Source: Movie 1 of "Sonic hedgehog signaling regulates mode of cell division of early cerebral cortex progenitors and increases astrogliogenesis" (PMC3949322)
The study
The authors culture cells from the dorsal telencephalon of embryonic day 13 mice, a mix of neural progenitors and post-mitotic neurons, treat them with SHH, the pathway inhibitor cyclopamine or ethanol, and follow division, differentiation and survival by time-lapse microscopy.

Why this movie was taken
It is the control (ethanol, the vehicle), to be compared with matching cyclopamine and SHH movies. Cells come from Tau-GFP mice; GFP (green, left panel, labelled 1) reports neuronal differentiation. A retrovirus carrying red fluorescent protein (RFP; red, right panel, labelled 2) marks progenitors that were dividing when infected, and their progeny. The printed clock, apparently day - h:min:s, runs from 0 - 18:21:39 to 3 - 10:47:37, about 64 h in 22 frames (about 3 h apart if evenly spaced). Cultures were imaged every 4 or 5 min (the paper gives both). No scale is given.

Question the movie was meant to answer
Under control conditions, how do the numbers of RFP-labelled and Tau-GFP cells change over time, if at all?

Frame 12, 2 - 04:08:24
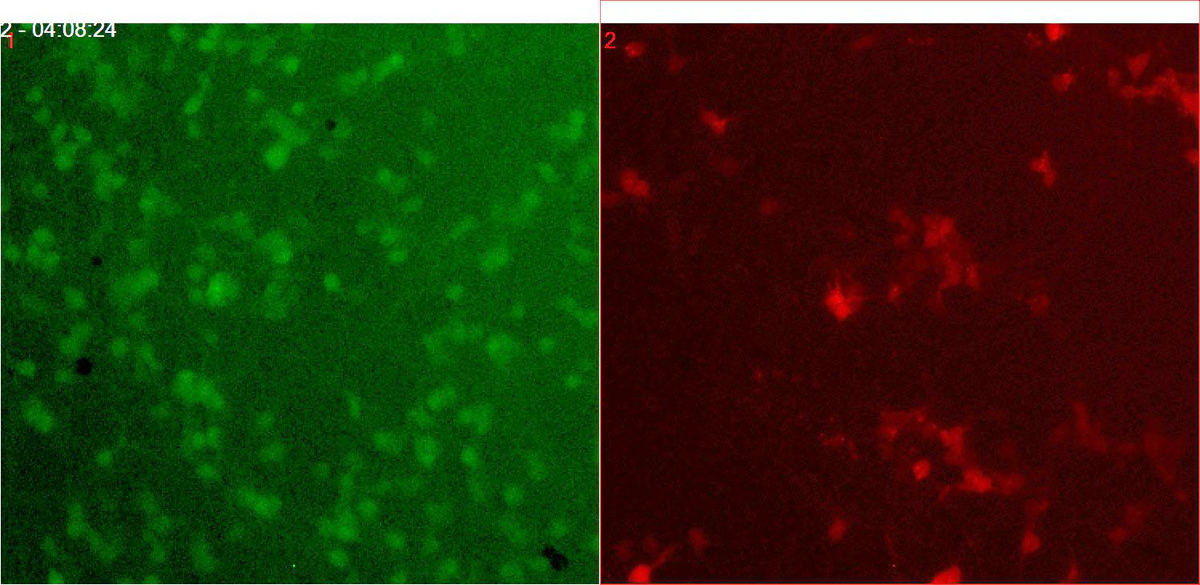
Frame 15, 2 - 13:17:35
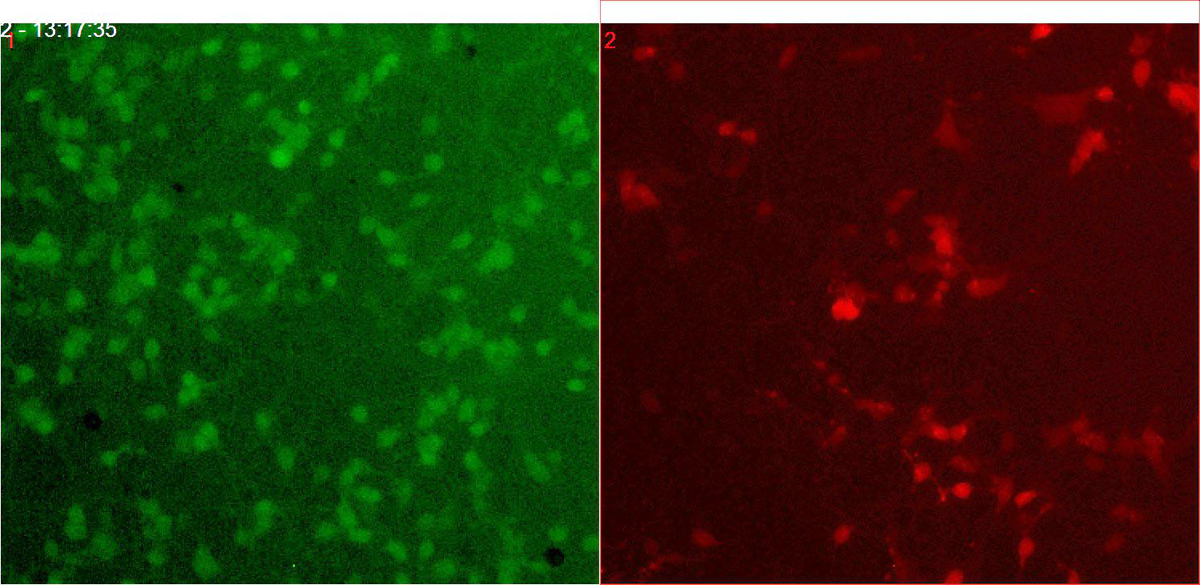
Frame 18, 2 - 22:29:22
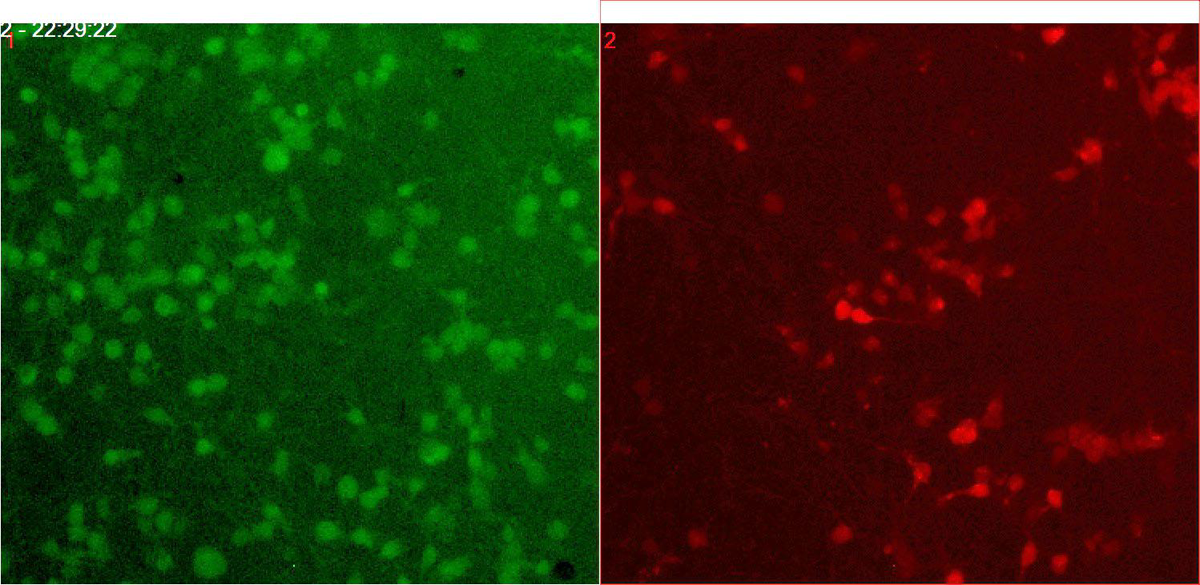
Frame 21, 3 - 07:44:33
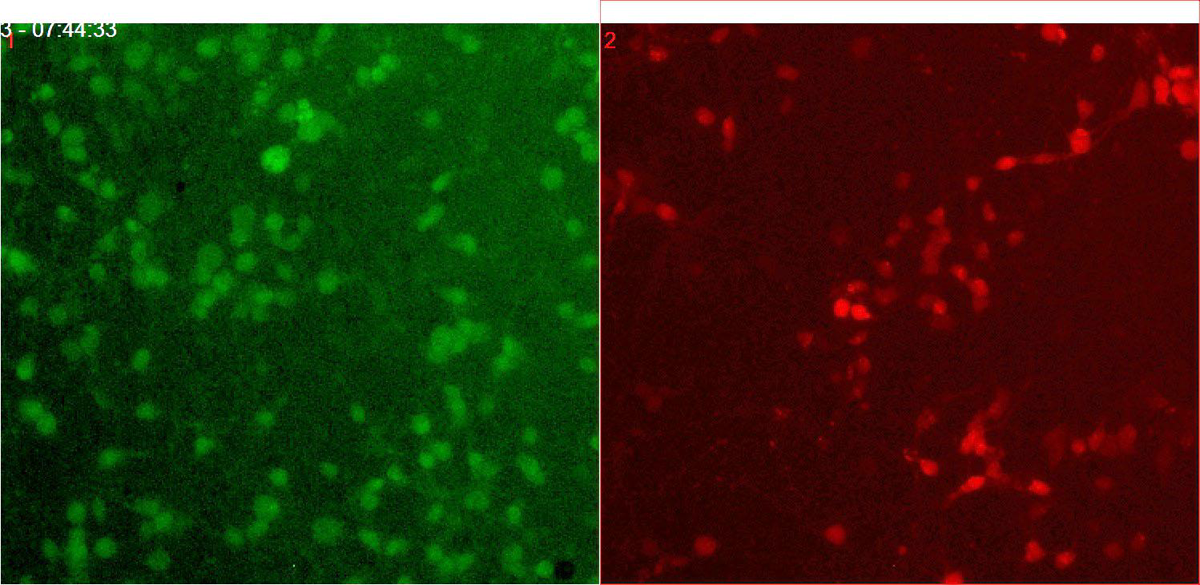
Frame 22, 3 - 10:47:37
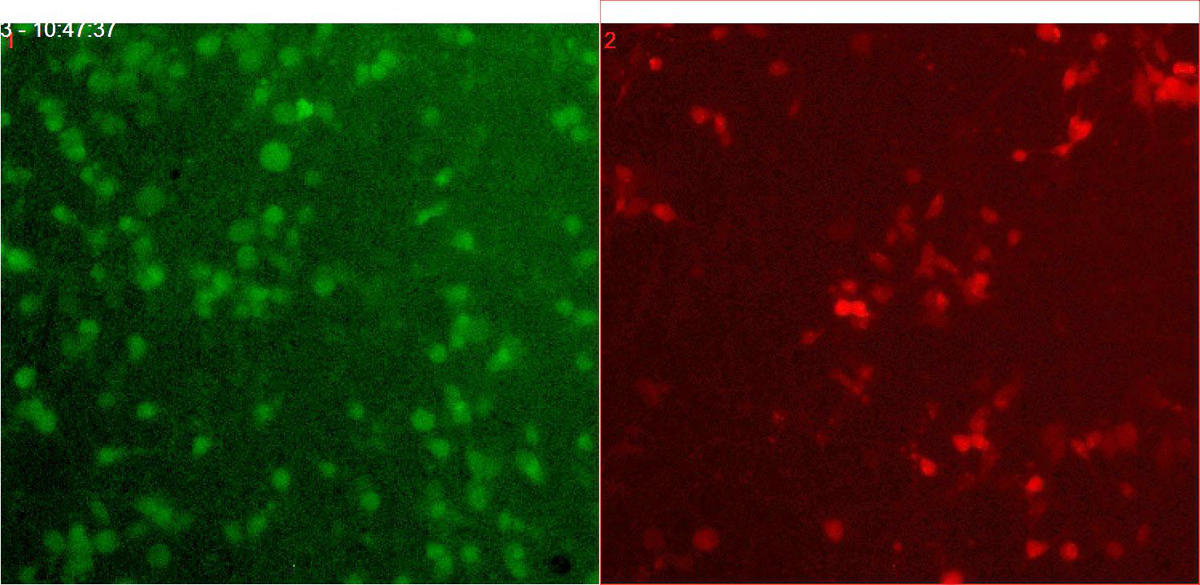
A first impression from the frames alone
Two presumed sisters stay pressed together and switch on Tau-GFP in parallel. Seen: one bright, Tau-GFP-negative RFP body becomes lobed, then is replaced by two similarly bright cells that stay in contact for about eighteen hours. Tau-GFP bodies matching both outlines appear and brighten, and one cell puts out a long process that later disappears. Known: cortical progenitors can make symmetric neurogenic divisions. Inference: both daughters became neurons at nearly the same pace, so commitment may have been set in or before the mother. Prolonged contact could also coordinate the two cells. The division itself falls between samples.

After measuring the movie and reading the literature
A likely sister pair both become neurons
In a control culture of mouse cortex cells, one bright red-labelled cell appears to split into two adjacent cells that both gain a green neuronal marker over about 15 hours, which fits the familiar kind of division that gives two neurons; whether they do so in step is not shown.

Tests that could not be run, or went against the claim, come first. Mitosis, depth and cell-type stains are not available here. The test of equal pace came out weak: the two raw green traces correlate at 0.986, but once local green haze is subtracted the figure is 0.646, reached by 20 of 186 control placements, and the two cells peak in different frames. So 'in parallel' is narrowed to 'both turn green within the same 15 h'. This is one pair in one of three movies.

What is seen is still good. Cortical progenitors can end their lineage by dividing into two neurons. Here a bright RFP body rounds up, becomes bilobed, and is replaced by two bodies of similar size and brightness whose centres separate from about 11 to 18 px. Neither a tight nor a wide measure of red doubles across the change, which favours a split over the arrival of a second cell, though red is near saturation. Before the split the body shows no green above its surroundings. Afterwards, green under each cell climbs from about 0.4 to about 1.0 of a typical green neuron. None of 186 control placements shows so large a double rise, and one of 186 does after local subtraction. Bleed-through is unlikely, since other bright RFP cells have almost no green. The cells remain adjacent for about 18.5 h, as far as blur allows, and the right one loses a process by about frame 20.

Sisterhood and neuronal identity are inferred. The pair is followed for less than the paper's average cycle of about 20 h, so absence of further division does not prove they have left the cycle. Commitment in the mother and any effect of contact are untested; close RFP pairs in general are no more alike than their positions predict. The other movies give no confirmed repeat, only one loose analogue in cyclopamine.

The source paper counts this class as Symmetric Terminal, draws it in control lineage trees and records 95 in controls, without showing this pair's Tau-GFP. The nearest paper opened, Attardo 2008, filmed cortical progenitors whose two daughters both turned on a neuronal reporter, sometimes at different times, and already argued that the programme may begin in the progenitor. What remains new is one more example in another culture and reporter. It is probably real, and ordinary.

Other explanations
1. Unlabelled neurons above or below the pair, or green haze. For: dense widefield field, a green body arrives at the upper right in f20-22, and the tight correlation weakens after local subtraction. Against: green peaks settle under both red bodies and the double rise survives subtraction (1 of 186). About 0.15.
2. Two cells present already, or one arriving. For: dimmer RFP bodies adjoin in f9-14, mitosis unsampled. Against: red does not double over f14-18. About 0.12.
3. Bleed-through, gain or display change. Against: red fairly flat while green more than doubles, other bright RFP cells not green, and the rise persists relative to reference neurons. Under 0.03.
4. Contact coordinates the two cells. Untested. Close RFP pairs in general are no more alike in green than shifted positions (p 0.09-0.75, frames 18-22). This is a mechanism on top of the main reading; about 0.05.

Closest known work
Nearest: PMC2398773 (Attardo 2008; opened), live imaging of mouse E10.5-12.5 cortex slices with Tubb3-mGFP. Same: one progenitor gives two neurons, both daughters turn on a neuronal reporter, and the authors already infer that expression can begin in the progenitor. Differs: slices, another reporter, onset averaging 45 min for basal progenitor daughters, and an example pair with different onsets (24 and 72 min) that 3 h sampling could not separate. Left as new: only one further example, with Tau-GFP in dissociated culture.
PMC3179506 (Namba 2011; opened): red retrovirus and time-lapse in postnatal dentate slices, 45% of progenitors dividing into pairs of neuron-committed cells; fate read by fixed staining.
PMC4779908 (Ortega and Costa 2016 review; opened): live lineage tracing of adult neural stem cells; background.
PMC3949322 (source; opened): tallies symmetric terminal divisions in this culture system.

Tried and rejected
Tight green correlation of 0.986: weakened to 0.646 by local subtraction, with 20 of 186 control placements as high.
Permutation of green among close RFP pairs gave p of 0.001 or below in frames 21-22; keeping pair geometry and shifting positions removed it (p 0.09-0.75).
Whole-window red-green correlation: weak (null fraction 0.04 at best).
A second RFP pair near (445,382) was not a clean division.
The double-positive cutoff for movies 2 and 3 was not scaled to their own green range, so its zero count is not evidence of absence.
Not runnable: mitosis at 4-5 min frames, z-stacks, marker staining, and onset times of unrelated touching cells (too few trackable at 3 h).

